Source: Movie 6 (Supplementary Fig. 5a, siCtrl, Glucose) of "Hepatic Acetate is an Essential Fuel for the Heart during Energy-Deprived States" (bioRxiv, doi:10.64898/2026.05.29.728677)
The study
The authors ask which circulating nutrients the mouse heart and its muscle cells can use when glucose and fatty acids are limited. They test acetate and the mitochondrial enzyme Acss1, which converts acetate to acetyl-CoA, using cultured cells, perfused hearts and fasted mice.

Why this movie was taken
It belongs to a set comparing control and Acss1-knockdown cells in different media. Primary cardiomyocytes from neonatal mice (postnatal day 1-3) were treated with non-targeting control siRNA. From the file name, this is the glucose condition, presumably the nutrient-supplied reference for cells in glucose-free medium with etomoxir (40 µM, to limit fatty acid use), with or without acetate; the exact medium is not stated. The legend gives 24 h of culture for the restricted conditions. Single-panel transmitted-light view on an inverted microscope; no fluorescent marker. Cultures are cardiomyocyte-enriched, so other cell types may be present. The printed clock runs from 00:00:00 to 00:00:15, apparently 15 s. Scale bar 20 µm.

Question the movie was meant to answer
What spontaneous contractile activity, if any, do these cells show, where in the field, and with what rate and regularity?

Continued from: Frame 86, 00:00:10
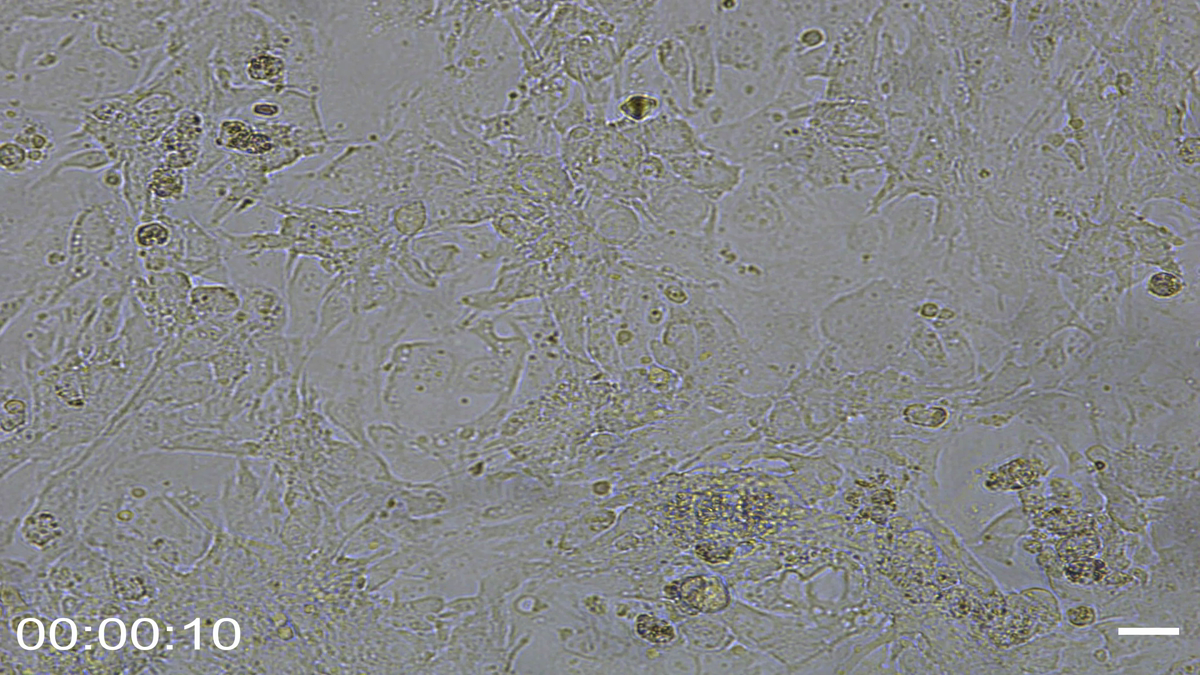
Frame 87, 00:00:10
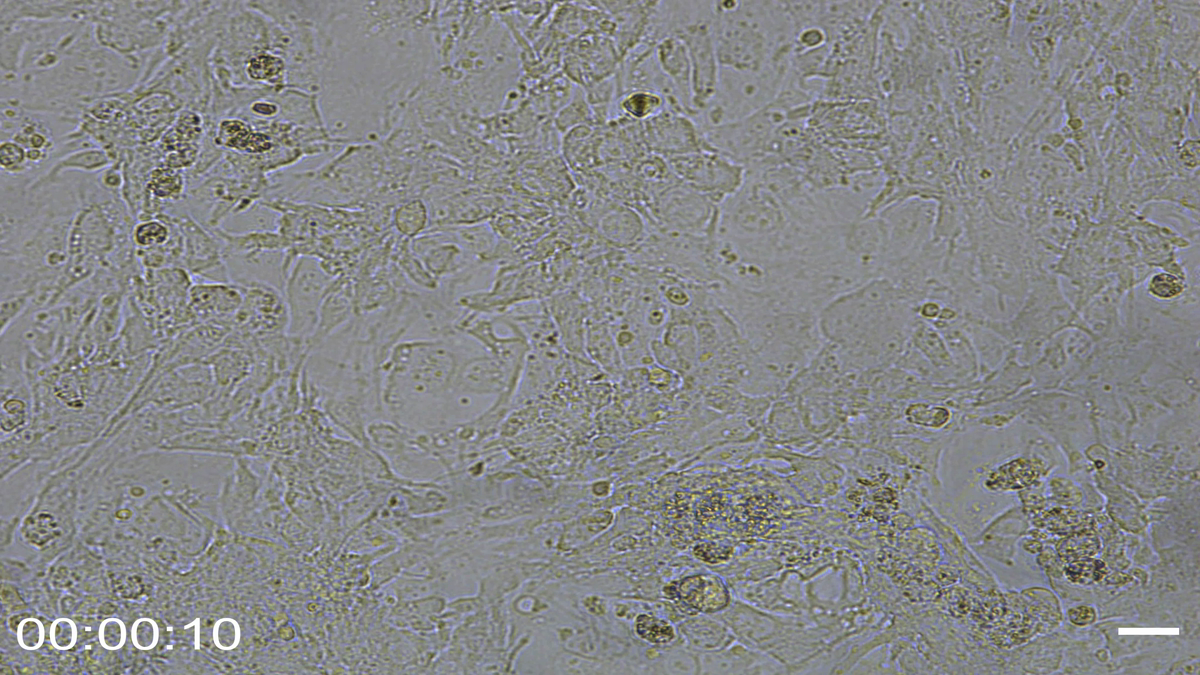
The sheet relaxes again, completing the second beat of the last interval. The dark body moves about 1 µm outward, small bodies beneath the patch shift down and right by about 0.7 µm, and the oval and far-right bodies move out by 0.6-0.8 µm. This reversal fits falling calcium, detaching cross-bridges and recoil of stretched attachments. In the upper centre, the cells between the dark body and the small bodies are the likeliest source of pull, because features on either side separate as it is released.

The same holds around the large granular cell: it re-lengthens by about 1.6 µm while the cluster beside it moves away. The lower-left bodies also swing back by about 0.8 µm. Several centres let go in the same short step, which fits a common electrical trigger for the beat, though voltage and calcium are not recorded.

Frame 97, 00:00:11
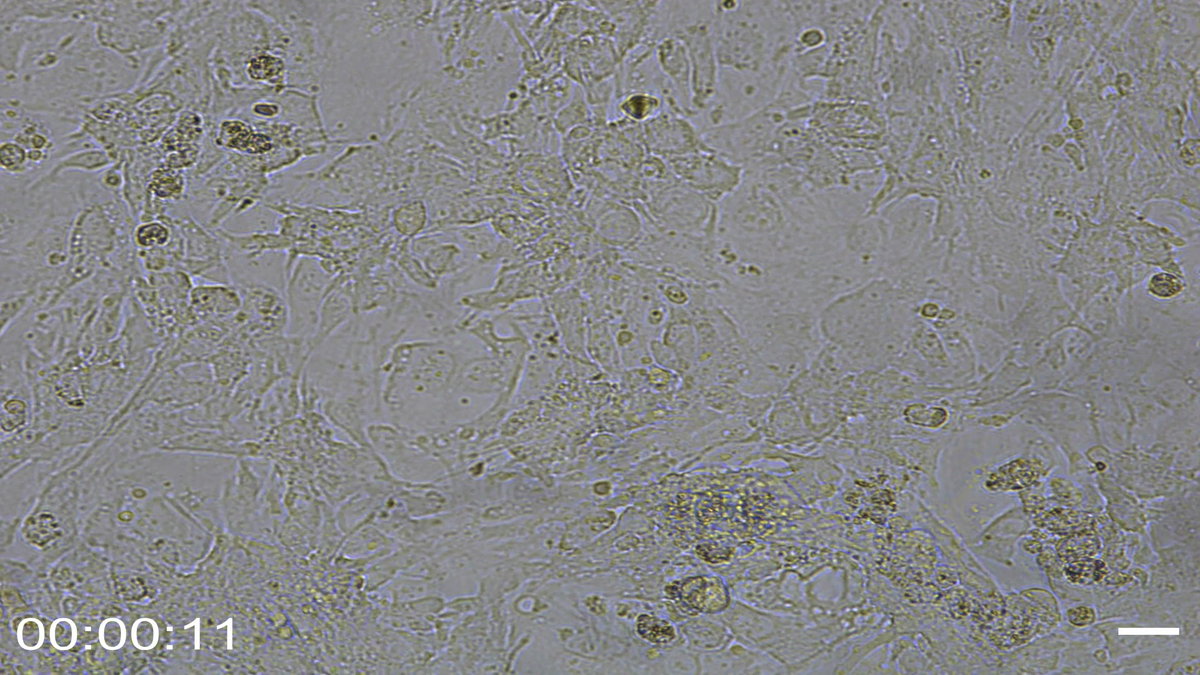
The sheet keeps beating, but the even spacing is interrupted around 00:00:10. The upper-centre patch partly pulls in and relaxes, then is held inward in two neighbouring views before resting again; after that, contraction and rest alternate quickly, with strokes at the end about 0.25 s apart. The patch may have paused or fired early, but all regions change pattern together and the views here are probably unevenly spaced in time, so I would not call this an arrhythmia.

The final stroke is clear everywhere: the dark body moves about 0.7 µm toward the cells below, the oval body 0.8 µm inward, and the lower-left bodies about 1 µm down and right, toward the granular sheet. The large granular cell shortens by almost 2 µm, and the cluster beside it moves about 1 µm toward it. Separate regions moving toward their own centres show active contraction beyond the upper-centre patch.

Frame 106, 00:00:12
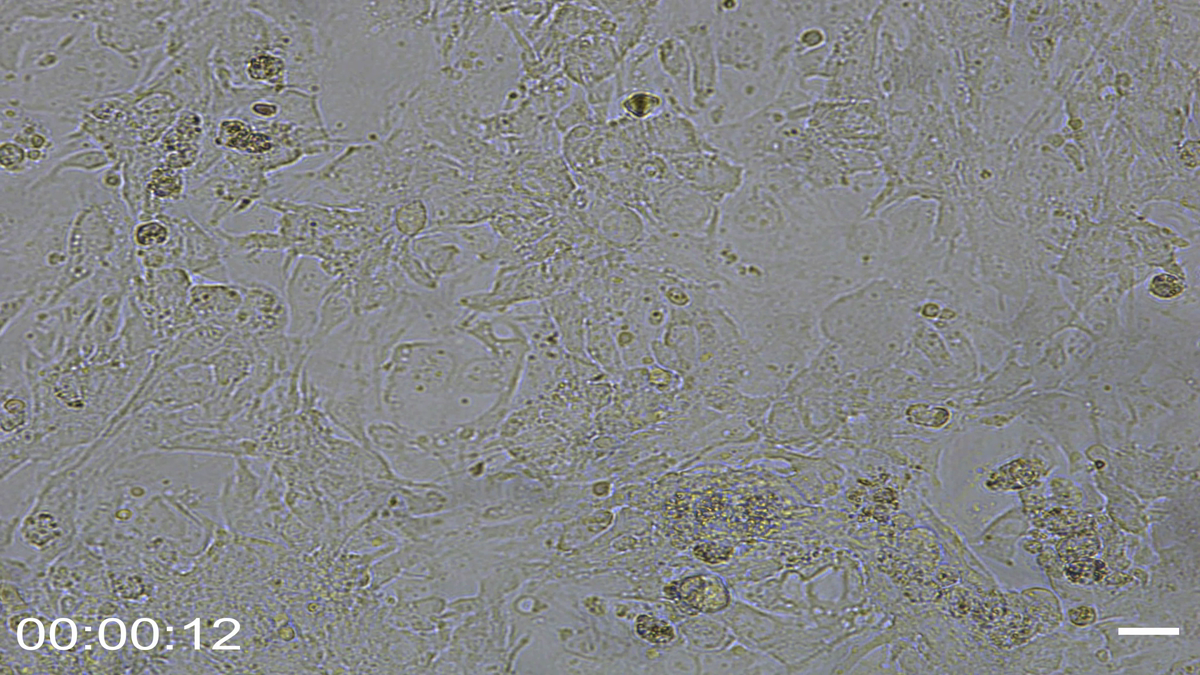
The sheet relaxes from the last stroke and then beats three more times before it is caught at rest. The upper-centre patch pulls its dark body in and releases it on each beat, with intervals again close to 0.3 s, so the regular rhythm is present here. The outer position at the end is a moment between beats, with calcium low, not a long diastole.

In the lower left, the small bodies swing about 1 µm toward the granular sheet and back on the same beats. The large granular cell shortens by 1.5-1.8 µm and recovers each time, with its neighbours on both sides drawn in. Repeated cycles of the same size suggest that calcium release and reuptake are not failing at this rate. The timing match supports electrical coupling, while the inward pull at each centre makes passive tugging from one patch unlikely.

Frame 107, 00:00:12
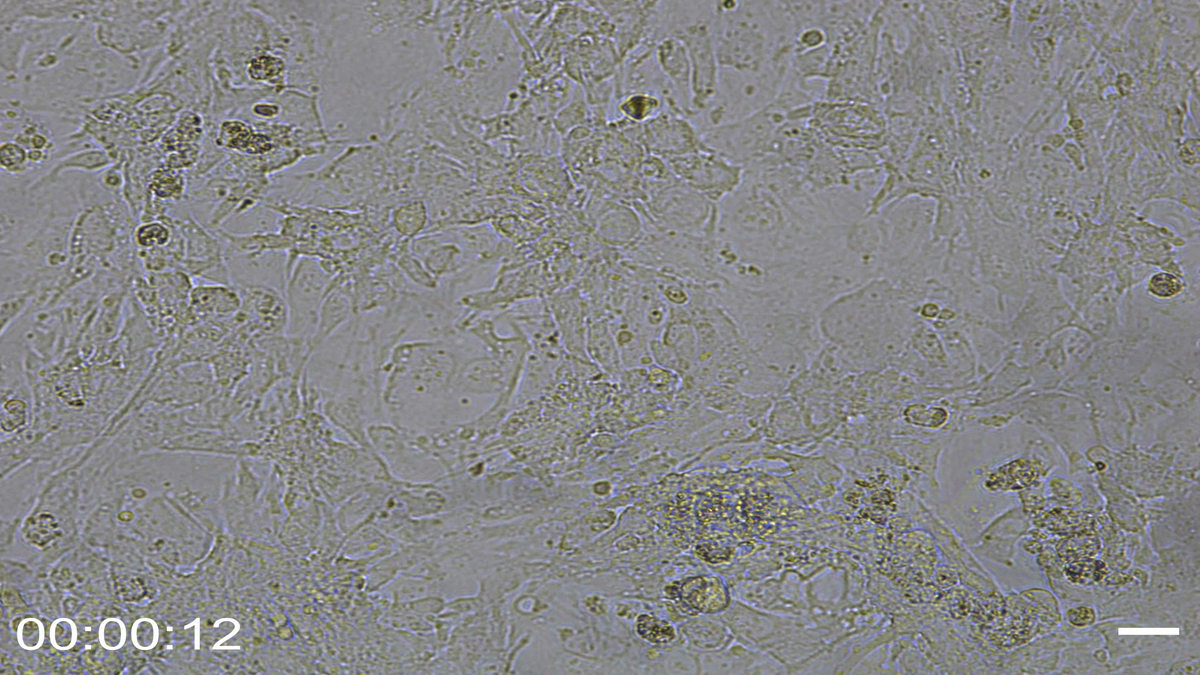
The whole sheet contracts in one step from rest, about 0.12 s between views, so calcium release has restarted cross-bridge pulling in many cells at nearly the same time. The dark body moves almost 1 µm toward the cells below, the small bodies beneath the patch edge up and left by about 0.8 µm, and the oval and far-right bodies move inward by 0.6-0.7 µm. This stroke comes roughly 0.3 s after the last.

In the lower left, the small bodies move down and right by about 1.1 µm, toward the granular sheet and away from the upper-centre patch. The large granular cell shortens by about 2 µm end to end, and the cluster beside it moves about 1 µm toward it. Pull toward several centres, in directions a single patch could not produce, fits separately contracting myocytes joined into one rhythm, probably by gap junctions.

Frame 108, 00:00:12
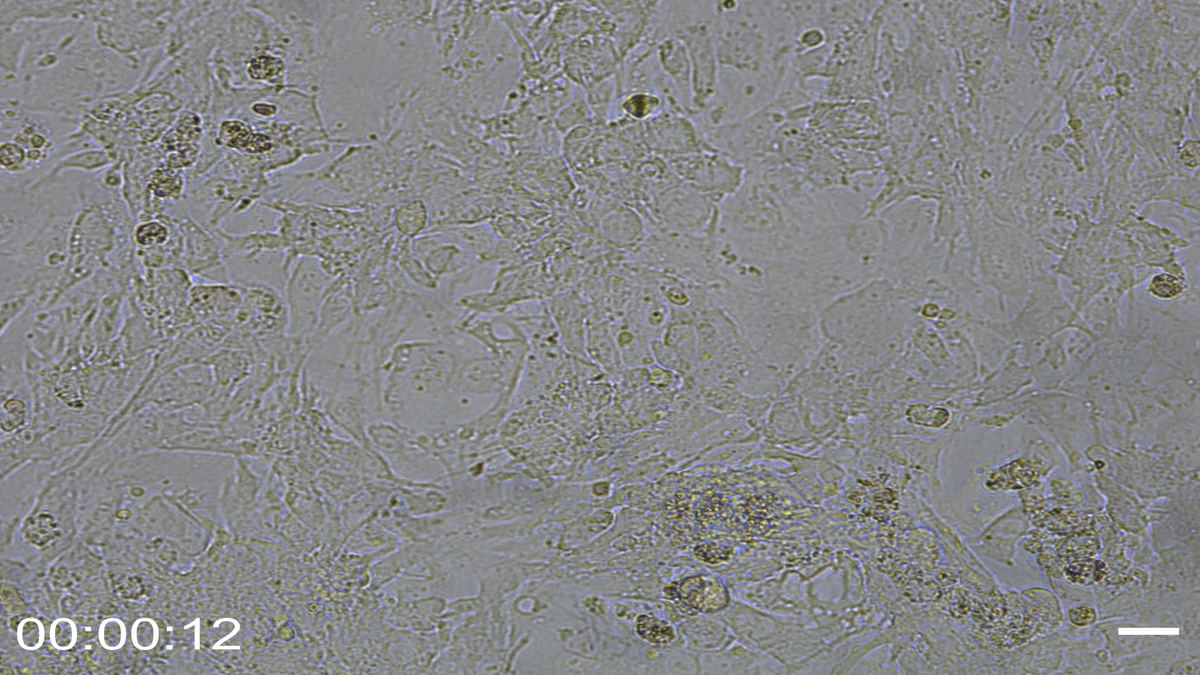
The sheet relaxes, completing the beat that began in the last interval, as expected when SERCA and the sodium-calcium exchanger lower calcium and cross-bridges let go. The dark body moves about 0.6 µm back out, with some return still to come, the small bodies beneath the patch shift down and right by about 0.8 µm, and the oval and far-right bodies move outward by 0.6-0.8 µm.

In the lower left, the small bodies return up and left by about 1 µm. The large granular cell re-lengthens by nearly 2 µm while the cluster beside it moves almost 1 µm away, which shows that its shortening is fully reversible. The upper-centre patch appears slightly behind the lower cells in this release, but row-by-row camera timing can account for a lag of that size.

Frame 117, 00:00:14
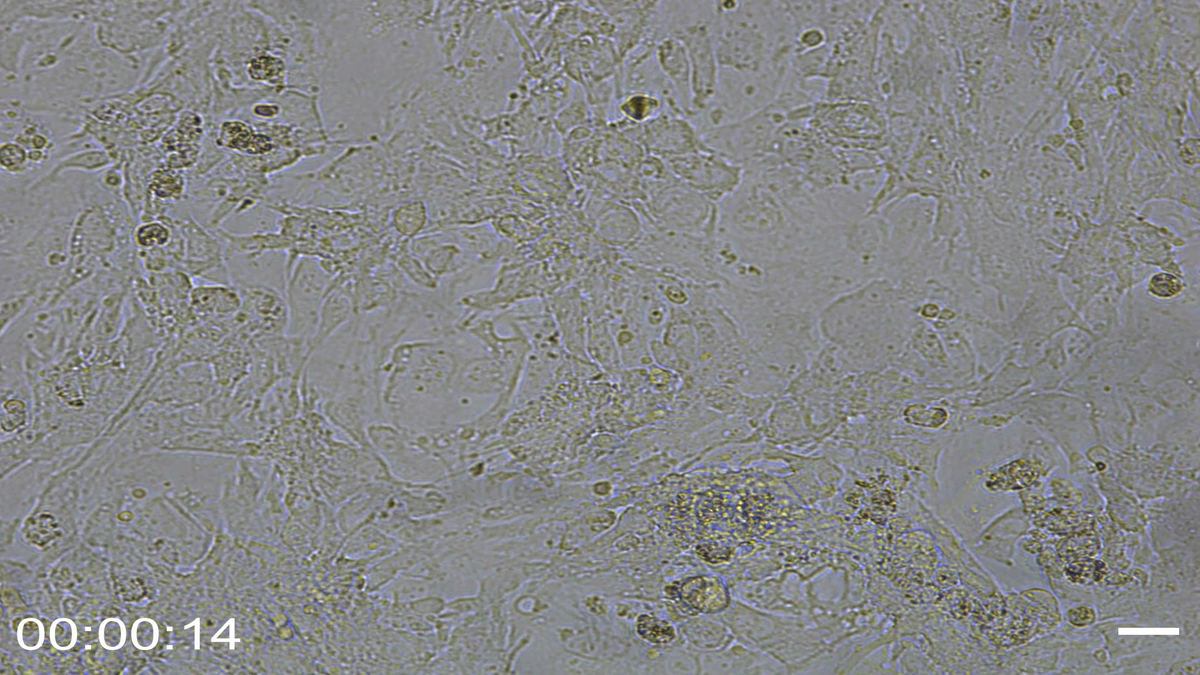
The sheet beats four times in about a second, ending contracted at 00:00:14. The upper-centre patch draws its dark body in by roughly 1 µm on each stroke, at intervals of about 0.3 s, with a brief release between. The last stroke is shared by every active region: the dark body and the oval body move inward by 0.8-0.9 µm, and the lower-left bodies move about 0.9 µm toward the granular sheet.

The large granular cell shortens on the same beats by 1.7-1.8 µm. The cluster and the small body on opposite sides of it approach each other by about 1 µm, so its ends are drawn together rather than carried sideways by a neighbour. That is active contraction by this cell or by myocytes lying with it. Equal strokes with full recovery show no sign of fatigue over these beats.

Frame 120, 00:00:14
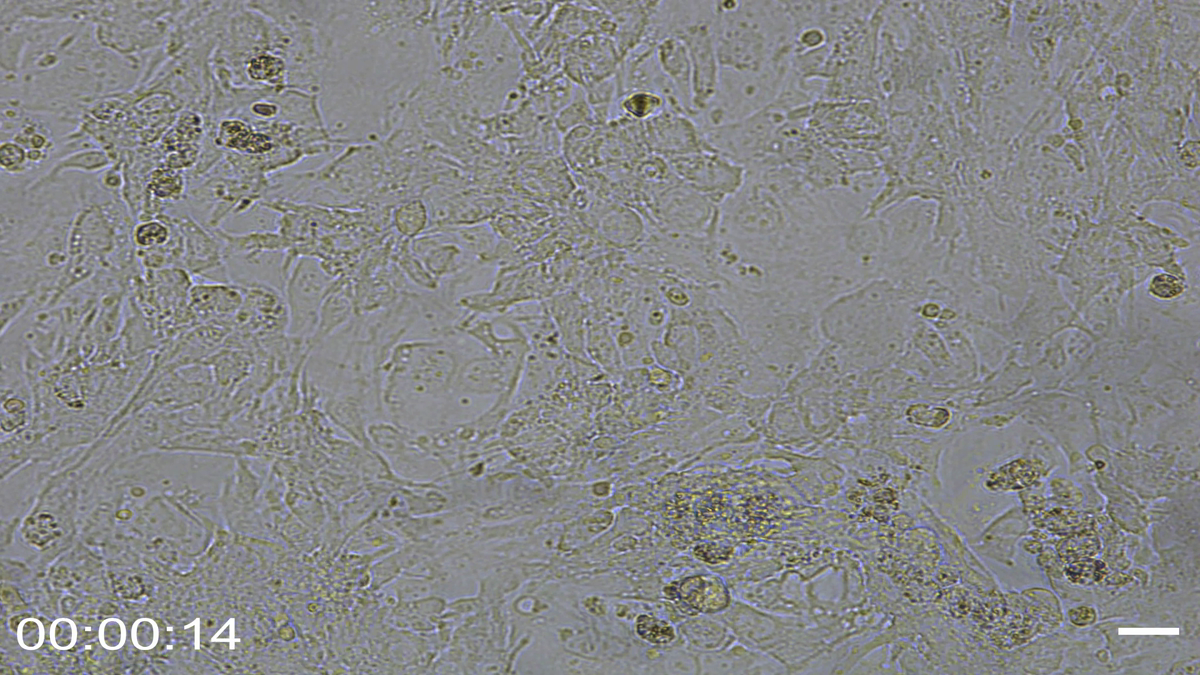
The sheet relaxes from the beat caught at 00:00:14, and the lower and right-hand cells then complete one more. In the recoil the dark body moves about 0.7 µm outward, the oval body 0.8 µm outward, and the lower-left bodies about 0.9 µm up and left, as expected when calcium falls and cross-bridges detach.

Midway through, the large granular cell shortens again by about 1.7 µm, the lower-left bodies swing in by about 1 µm, and the oval body moves inward by about 0.6 µm; all are back by the end. This is a full beat, with the size and 0.25-0.3 s spacing of the others, not a small twitch or a focus change. The upper-centre patch stays near its outer position in these views. Its stroke probably fell between them, since upper and lower parts of each view are recorded at slightly different moments, but a beat that failed to reach the patch cannot be excluded.

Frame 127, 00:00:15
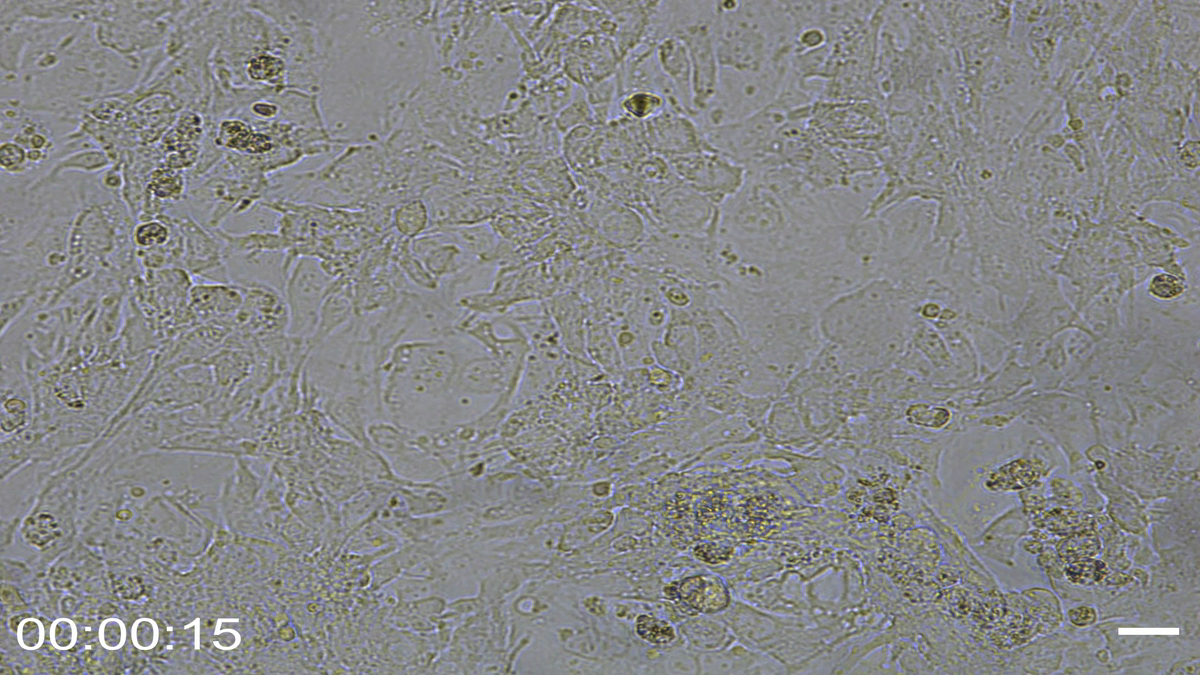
The sheet beats at least once more, probably twice, and ends at rest. Early in the interval the lower-left sheet and the large granular cell move inward part-way, by about 0.7 µm, and release. A full beat follows: the lower-left bodies swing about 1 µm, the granular cell shortens by about 1.7 µm, the oval body is drawn in, and the upper-centre patch pulls its dark body in by almost 1 µm one view later. Everything then returns to its relaxed position and is still there at 00:00:15. The final rest looks slightly longer than earlier ones, but view spacing is probably uneven here, so I would not read it as slowing.

Over the clip, these control cells show spontaneous beating across most of the cell-covered field, including the upper-centre patch, the lower-left sheet and the large granular cell. The rate is about 3.3 per second and regular through most of the recording. Repeated full recovery shows enough ATP for contraction and relaxation, without identifying the fuel.

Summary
Neonatal cardiomyocytes beat without nerves: spontaneous depolarisation raises calcium, myosin pulls on actin, and ATP-driven calcium pumping with cross-bridge release restores rest. Here the sheet beats from the first second to the last, close to fifty times in about 15 s. In the upper centre, a dark rounded body, probably carried passively, moves about 1-1.5 µm toward the cells below it and back on each beat; bodies on other sides of the patch converge and separate in step, so inward is contraction. The lower-left sheet swings attached bodies by about 1 µm, and the large granular cell shortens by up to about 2 µm, roughly 4-5%, with neighbours on both sides drawn in. Several more centres contract in the same rhythm, while flat areas between them move little. Each region returns to its resting position between beats, and no contracture or progressive failure appears. These cells therefore had enough ATP to cycle fast for 15 s; the movie does not identify the fuel.

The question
The movie answers it well. Contraction is spontaneous and spread over most of the cell-covered field: compare contracted frames at 00:00:10 and 00:00:12 with relaxed frames at 00:00:07 and 00:00:15. The rate is about 3.3 Hz (200 per minute, one beat per 0.3 s), assuming the clock runs in real time. That interval lies inside the wide range reported for single cultured mouse primary cardiomyocytes, 0.12-5.3 s, though it is faster than their average [PMC8178324]. Only two or three views cover each beat, so a faster rate near 4.9 Hz could in principle mimic it; the steeper contraction than relaxation obtained by combining many beats favours 3.3 Hz. Rhythm is regular through most of the clip, with breaks in spacing in the first half second, near 00:00:10 and in the last second that could be uneven frame timing. In single companion clips, control cells with etomoxir alone showed no detectable beating, etomoxir with acetate restored beating near 3 Hz, and Acss1-knockdown cells in glucose beat near 2 Hz. One field each cannot establish an effect of fuel or Acss1.

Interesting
1. The regions share one beat across a field about 400 µm wide. Lower cells seem to lead the upper ones by 50-90 ms, but a similar top-to-bottom offset appears in other cultures of the set, so camera row timing is the likely cause. I am confident of the shared rhythm and less sure that gap junctions carry it. Fast calcium imaging with a gap-junction blocker would test this.

2. The sheet pulls toward many separate centres, with thin areas between them stretched. This suggests islands of active myocytes joined by passive or weakly contracting cells, perhaps fibroblasts, which could still conduct current. Confidence in the many active centres is high, in the cell types low. Sarcomere and fibroblast markers, with blebbistatin to stop motion while calcium is imaged, would separate them.

3. The rhythm breaks near 00:00:10 and after 00:00:14 could be early or dropped beats, or frames lost in recording. All regions change together, which fits either a pacemaker change or lost frames. Confidence in a real arrhythmia is low. A longer recording at 50 frames per second or more, with a voltage dye, would decide.

